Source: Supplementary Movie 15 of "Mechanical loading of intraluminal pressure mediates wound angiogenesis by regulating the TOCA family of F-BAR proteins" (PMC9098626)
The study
The authors study how blood pressure inside vessels affects the growth of new vessels, using injured zebrafish vessels and a microfluidic chip. On the chip, human umbilical vein endothelial cells (HUVECs) grow into a fibrin-collagen gel as hollow sprouts (angiogenic branches), and hydrostatic pressure can be applied inside them (intraluminal), outside them in the surrounding gel (extraluminal), or both.

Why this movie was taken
It is part of a set comparing acute changes in branch shape under different pressure loads. Here intraluminal pressure is added to a branch already under extraluminal pressure; the paper gives 1.2 mmHg for the extraluminal and combined loads. Differential interference contrast (DIC) imaging, single panel, no fluorescent marker. The methods give 10 frames per second for such recordings, about 3 days after sprouting was induced. No clock, scale bar or label is visible in the two frames seen; the moment of loading and the playback timing are not known.

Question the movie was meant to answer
Does the shape or width of the branch change when intraluminal pressure is added on top of extraluminal pressure, and if so how?

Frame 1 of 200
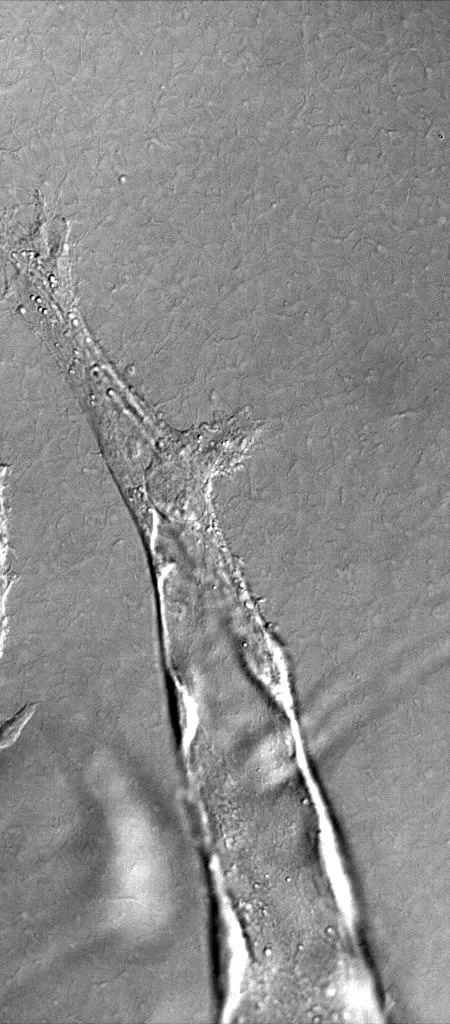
This is a living tube of human endothelial cells pushed out into a fibrin-collagen gel. Thin, flattened cells form the wall around a fluid-filled lumen that should open, off the bottom of the field, into the parent channel. At the far end the branch narrows into a granular stalk, and a protrusion with a ragged, spiky edge leaves its side. In Supplementary Movie 14, which appears to show this same branch in the same gel, that protrusion and the wall below it start smooth-edged and the shaft is more than a tenth wider, so the spikes here may be points where the cells stayed attached to the gel as they were drawn inward, rather than exploratory outgrowth.

The wall's shape depends largely on the pressure difference across it, balanced by cell tension and the gel's elasticity. Outside pressure tends to squeeze the tube or oppose its expansion; added inside pressure should offset that load. The test is whether the wall moves outward, and by how much.

At the start the lower shaft is open rather than collapsed: two refractile walls enclose a broad space that tapers toward the tip. The walls are uneven, thin in places and thickened in others, probably where cell bodies bulge inward. Presumably only extraluminal pressure is acting, though the movie does not mark it, so this reduced width serves as the baseline.

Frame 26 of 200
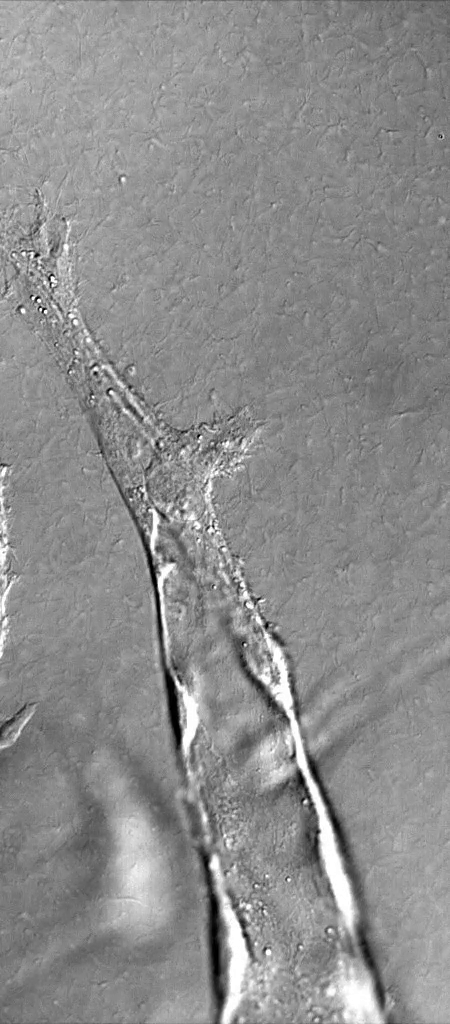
The branch holds its shape over this interval: both walls of the open shaft, the cell bulges along them, the spiky side protrusion and the narrow stalk keep their positions and spacing. The endothelial wall and surrounding gel therefore seem to be at or near mechanical balance. Either the added intraluminal pressure has not yet arrived, or it has and the tube did not visibly yield; without a loading mark the frames cannot separate these.

The stillness gives a useful baseline. If the recording rate of 10 frames per second applies here, only about 2.5 seconds have passed, too short for much cell crawling or remodelling but long enough for a soft, elastic wall to move if the load across it changed. The granules in the wall cells also stay put, so there is no sign of stretch along the tube. Slight differences in gel sharpness probably reflect focus rather than matrix strain.

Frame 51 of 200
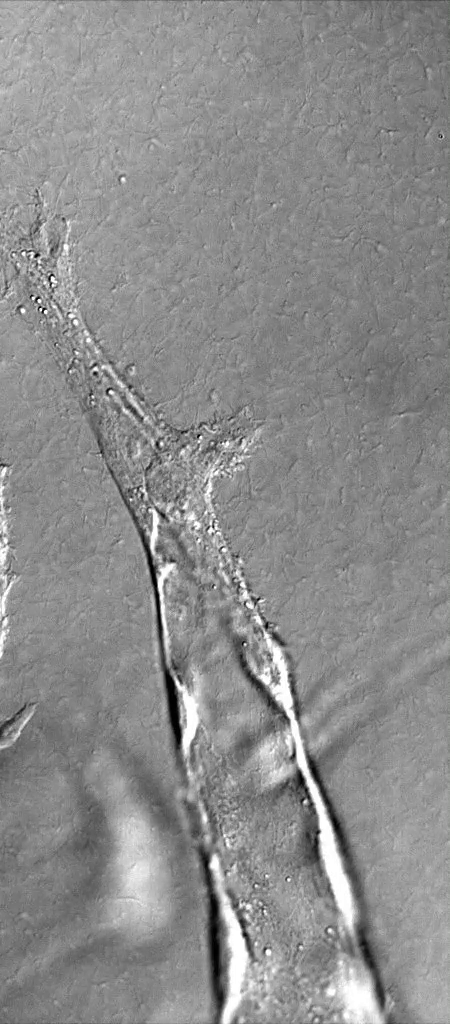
The endothelial tube remains in mechanical balance: both walls of the open shaft, the cell bulges and the granules in the wall keep their positions and spacing, and the side protrusion and stalk show no extension or retraction. Nothing yet suggests a change in the net load across the wall.

This lengthens the stable baseline to roughly 5 seconds if the recording rate applies. The intraluminal pressure may simply not have been added yet. If it has been, tension in the cells and support from the surrounding gel must be limiting any displacement to less than these frames resolve. A slow drift of the wall, as a creeping or draining gel might allow, is not evident either. The slight changes in fine texture on the wall facing the viewer are too small to separate from focus changes, so they are not evidence of cell stretch.

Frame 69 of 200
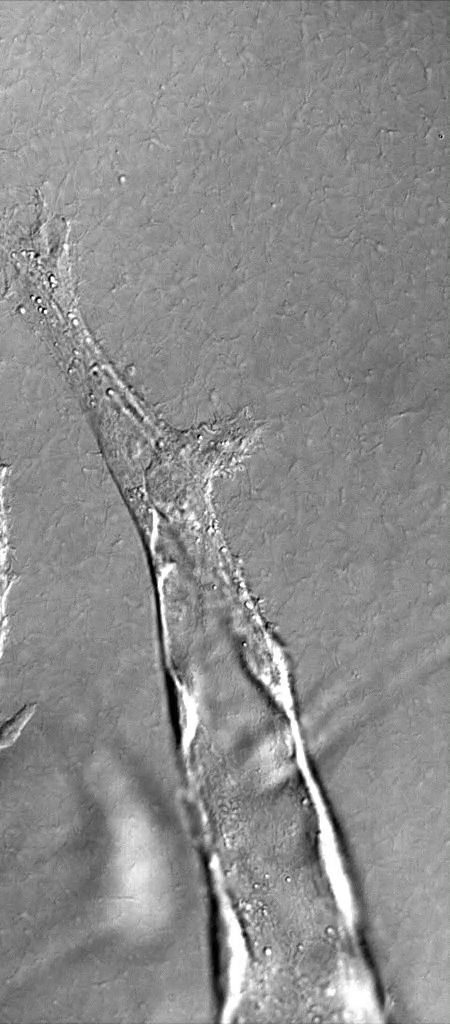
The endothelial tube still shows no response. Both walls of the open shaft keep their spacing, and the granules in the wall cells, the side protrusion and the stalk stay in place, so neither widening nor lengthwise stretch is visible. The thin stretch of wall between cell bulges, which might be expected to yield most easily, does not bow outward or inward either.

The quiet period now spans about 7 seconds if the recording rate applies. An elastic wall and gel would probably show a sizeable shift in load within that time. The net load on the wall has therefore probably changed little so far, either because intraluminal pressure has not yet been added or because cell tension and the gel are holding the wall against it. The frames do not separate these.

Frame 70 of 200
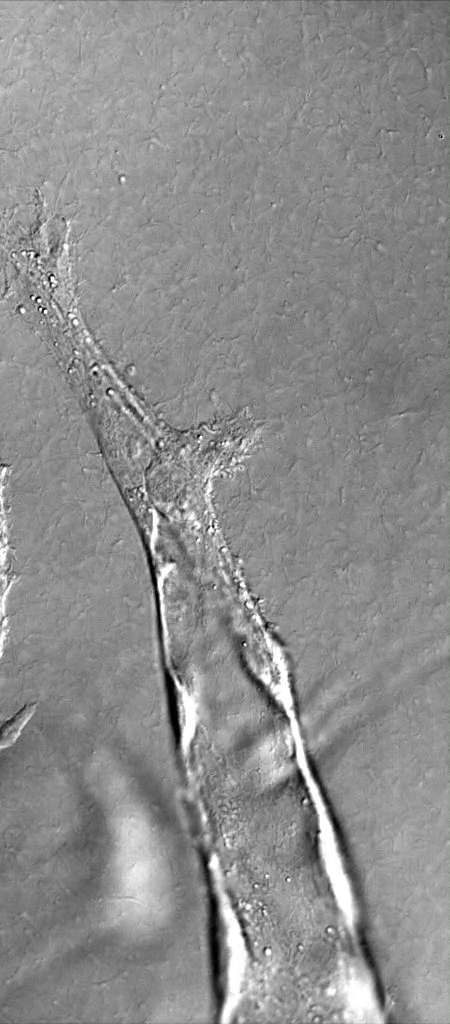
The endothelial wall starts to move outward at this single-frame step, about 7 seconds in and about 0.1 seconds long if the recording rate applies. The shift is tiny, but both sides of the shaft leave their resting places in opposite directions after a still baseline, and it is largest where the cell bodies bulge into the lumen. Net load across the wall has therefore probably just turned outward, as added intraluminal pressure would do, although nothing in the movie marks the loading.

The speed points to a passive mechanical response. Cells could not crawl or rebuild their cytoskeleton in this time, whereas a pressure step reaches the whole lumen at once and moves both walls together. The change in outer width is still close to the limit of what can be resolved in one frame, so its direction is more secure than its size.

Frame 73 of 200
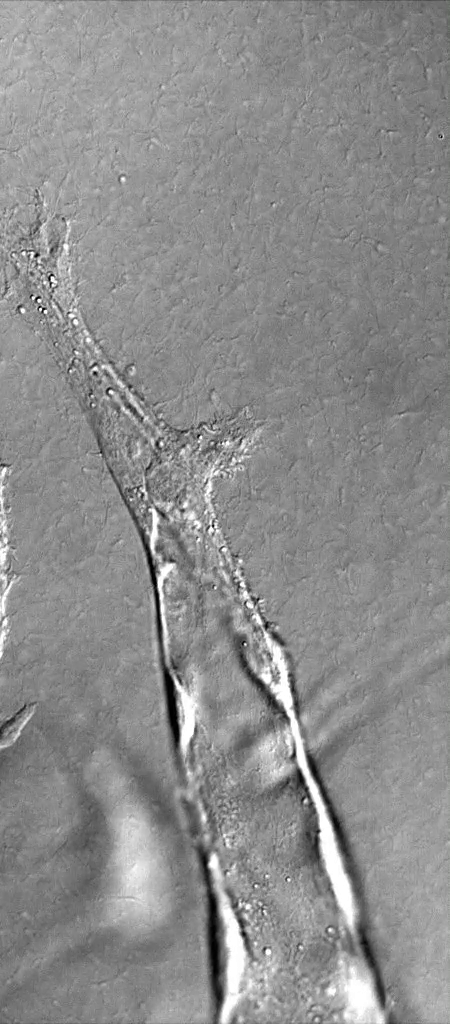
The endothelial tube is now widening fast. By this frame, about 0.4 seconds after the walls first moved if the recording rate applies, both walls of the open shaft have shifted away from the lumen and the outer width is up by nearly 1%. The thickened cell in the wall opposite the side protrusion moves most on its lumen face and less on its gel face, so it is being flattened against the gel as well as carried outward.

The granules in the wall facing the viewer stay almost in place between the two separating edges, as expected near the midline of a tube that expands. Gel texture beside and beyond the branch keeps its sharpness, so a focus shift does not explain the movement. Inside pressure relieving the outside squeeze is the likeliest cause. The movement has no visible delay between shaft regions, which fits pressure transmitted through the lumen fluid rather than active cell contraction spreading along the tube.

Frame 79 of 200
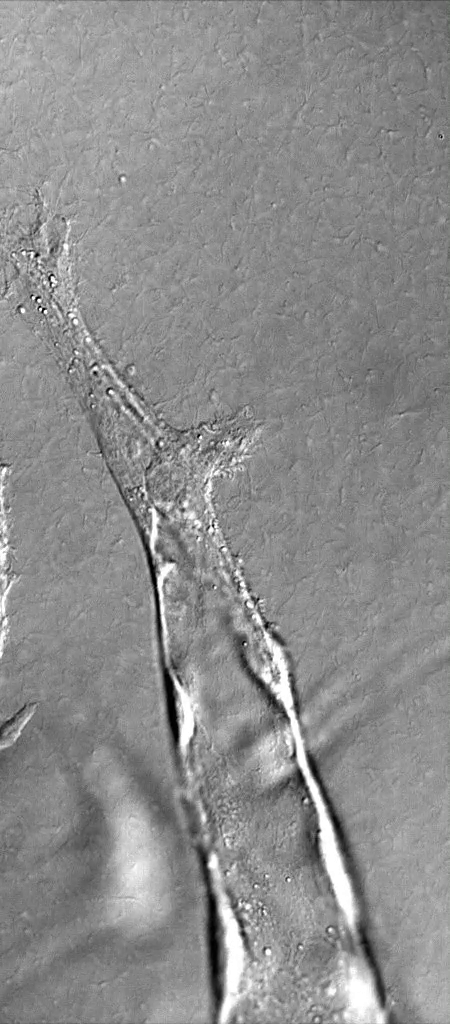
The endothelial tube has opened to a new width and is slowing, about a second after the wall first moved if the recording rate applies. The outer width is now about 1.4% above baseline, with most of that gained in the first half second, and the lumen gains proportionally more, about 5% between the facing cell bulges. The thickened cell opposite the side protrusion lies visibly flatter against the gel, so its body takes up part of the expansion.

A fast start that levels off is what an elastic wall and gel would show after a step in load: the wall moves until cell tension and matrix resistance again balance the pressure difference. The gel close to the shaft moves outward with the wall and less with distance, so the matrix is really being pushed. The stalk and side protrusion hardly move, which suggests that this thicker, anchored end yields much less than the open shaft.

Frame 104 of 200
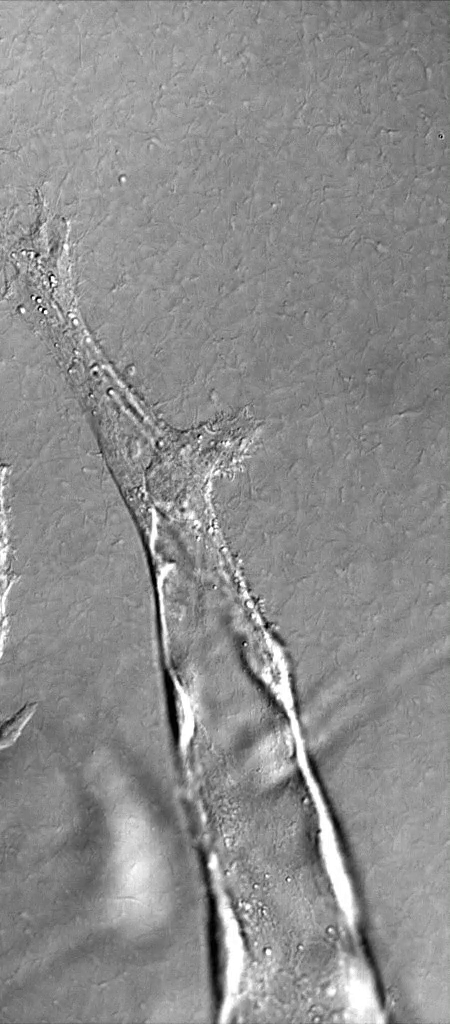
The endothelial branch stays inflated over these 25 frames, to about 10 seconds in if the recording rate applies. The outer width settles about 1.5 to 1.7% above its compressed baseline, and the flattened cell opposite the side protrusion remains pressed toward the gel. The load behind the expansion is therefore probably sustained rather than a brief pulse, with cell tension and the stretched gel holding it in check.

Toward the end of the interval the lower shaft's wall on the side bearing the protrusion starts to settle slightly back. The expansion remains small: pressing the lumen with about the same pressure as the surroundings should leave little net force to distend the wall, and what is seen is probably partial release from the outside squeeze.

The side protrusion keeps its overall position, but a small rounded outpocketing at the base of its lower edge, probably a bleb, is now distinct. Its growth had begun before the walls moved, so the new pressure cannot be its sole cause.

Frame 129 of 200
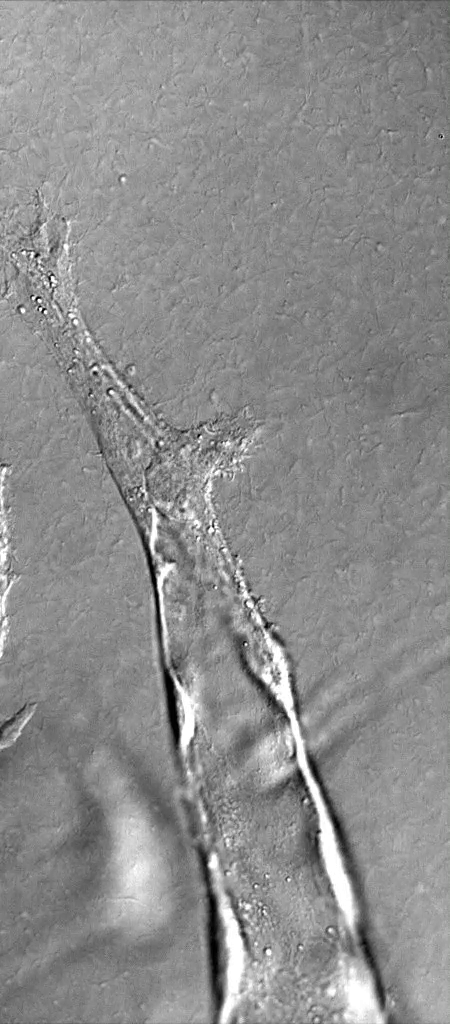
The endothelial tube slowly gives back part of its expansion, about 13 seconds in if the recording rate applies. The outer width is still about 1.4% above baseline, but the wall opposite the side protrusion creeps inward and the cell bulge in it regains some of its thickness, while the upper part of the protrusion-bearing wall keeps its new place. The tube is therefore settling unevenly rather than snapping back.

The inflation took about a second, whereas this return is drawn out over several, so it probably reflects a slower process. Fluid could be seeping through the wall and gel and evening out the pressures, the viscous gel could be rearranging, or cells could be pulling back by actomyosin contraction. The frames do not separate these. The rounded outpocketing on the side protrusion continues to enlarge, so the cell cortex there remains active or weakly held to its membrane.

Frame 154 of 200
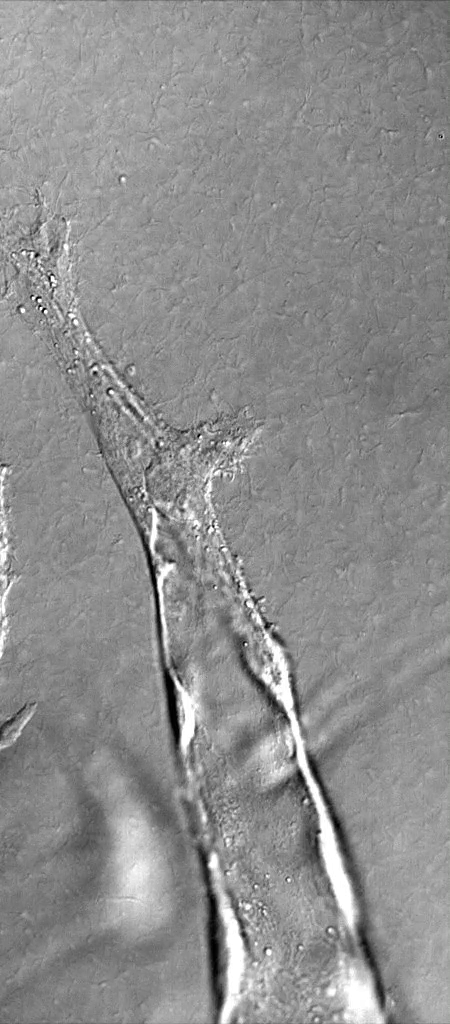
The endothelial branch continues its slow inward creep, about 15 seconds in if the recording rate applies. The outer width is now about 1.1% above the compressed baseline, so roughly a third of the expansion has been lost, mostly from the lower shaft and the wall opposite the side protrusion.

The gel beside the shaft moves back with the wall, as expected if cells remain bound to the fibrin-collagen matrix and the two deform together. A falling pressure difference across the wall would let both recoil elastically, and active contraction of the cells would pull the gel inward too, so this shared motion does not identify the driver. The upper protrusion-bearing wall still keeps its outward position, which suggests that local adhesion or gel support differs around the tube.

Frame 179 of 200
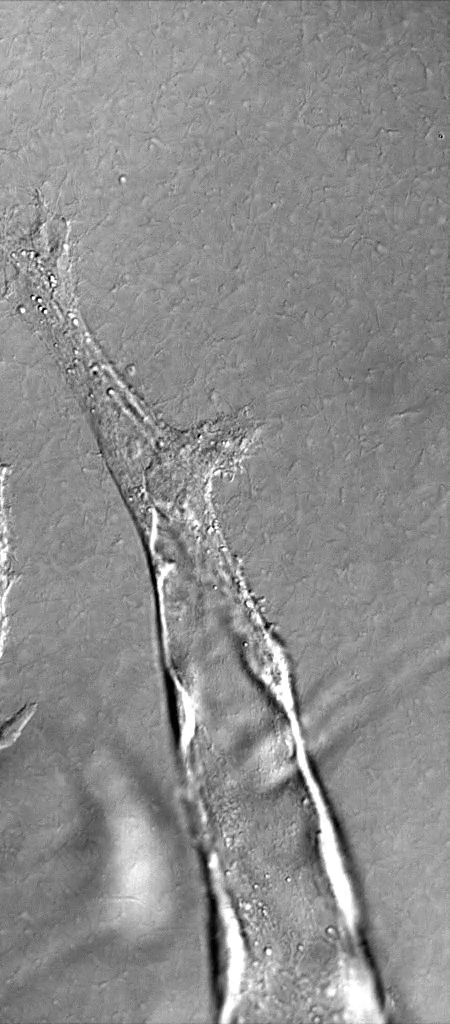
The endothelial branch has nearly stopped changing, about 18 seconds in if the recording rate applies. Its outer width stays about 1% above the compressed baseline over these 25 frames, and the wall opposite the side protrusion creeps inward only slightly. The tube is approaching a new balance, a little wider than before the load changed.

The answer taking shape is a small, fast widening that partly fades. If the inside load was added when the walls first moved, it has relieved the outside squeeze only modestly, probably because the pressures on the two faces are now similar and the gel and cell layer do not spring all the way back. The frames show shape, not pressure or tension, so this remains an inference. Comparison with a branch loaded only from inside would help tell balanced pressures from a stiff wall and gel. The outpocketing on the side protrusion persists.

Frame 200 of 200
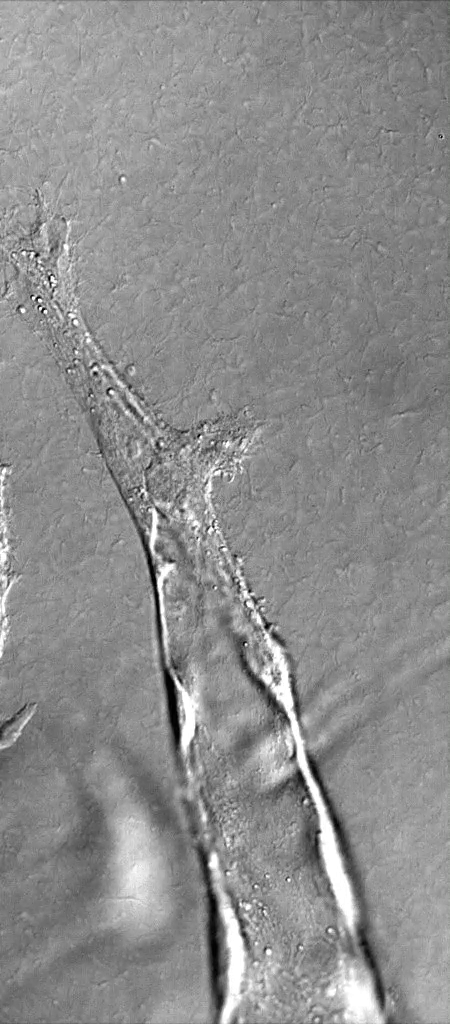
The endothelial branch ends the recording slightly wider than it began, about 20 seconds in if the recording rate applies. The outer width is about 0.8% above the compressed baseline, roughly half of its greatest gain, and the cell bulge opposite the side protrusion has regained much of its thickness without returning fully to its starting place.

If the intraluminal load was added when the walls moved, the answer is that a branch already pressed from outside opens quickly but only by one to two percent and then partly settles. The likeliest reason is still that similar pressures on both faces leave little net force to stretch the cell layer. In other work, stretching opens calcium channels such as Piezo1 and TRPV4 in endothelial cells [PMC9447863]; with so little strain these cells would probably receive only a weak stretch signal. The unmarked loading and single optical plane limit this, and slower cell responses would need longer recording. The stalk stays anchored, while the side protrusion still carries its enlarged rounded outpocketing.

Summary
The human endothelial cells form a hollow branch whose width depends on the pressure difference across its wall, balanced by cell tension and the fibrin-collagen gel. At frame 1 the lower shaft is open, with thin walls thickened where cell bodies probably lie, and it narrows into a granular stalk and a ragged side protrusion. The branch holds still through frame 69, about 7 seconds if the 10 frames per second rate applies. At frame 70 both walls begin to move outward together. The outer width gains nearly 1% by frame 73 and about 1.4% by frame 79, peaks at roughly 1.5 to 1.8% around frames 90 to 100, and then creeps back to about 0.8% by frame 200. The lumen gains proportionally more, about 5% at the cell bulges, because the thickened cell opposite the side protrusion is flattened against the gel. The gel beside the shaft moves with the wall, and gel texture keeps its focus, so the movement is real deformation.

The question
The movie answers this: the branch widens, quickly but only slightly, and then gives back about half. The abrupt start after 7 still seconds, with opposite walls and neighbouring gel all moving outward, most likely marks the arrival of intraluminal pressure, although the movie carries no loading mark. Supplementary Movie 14 appears to show the same branch being narrowed beforehand by more than a tenth; the widening here recovers only about an eighth of that loss. Similar pressures on both faces would leave little net stretching force, and the incomplete return suggests that the cells, their attachments or the gel had also rearranged. The single optical plane could hide movement in depth, and one branch gives no measure of variation.

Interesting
First, the inflation takes about a second but the partial return takes more than ten, and the wall opposite the side protrusion retreats while the upper protrusion-bearing wall keeps its place. Confidence in the movement is high; the cause is open. Fluid seeping through wall and gel, slow gel rearrangement or cell contraction could each do this. A synchronized pressure trace, with and without a myosin inhibitor, would separate them.

Second, a small rounded outpocketing, probably a bleb, grows on the lower edge of the side protrusion through the recording. It starts before the walls move, so the new load is not its sole cause. In zebrafish vessels, weakening the endothelial cortex by laser lets a bleb form at once [PMC7603353], and a locally weak cortex is a reasonable guess here. Membrane and actin imaging would test it.

Third, the upper shaft is studded with small spikes and granules on the side bearing the protrusion, while the opposite wall is smoother. In Supplementary Movie 14 this flank and protrusion start smooth, and the flank turns beaded as the shaft narrows, so the spikes are probably threads or patches still attached to the gel after the cells drew inward. That meaning is a guess. Actin and adhesion imaging with traction measurements around the tube would test it.

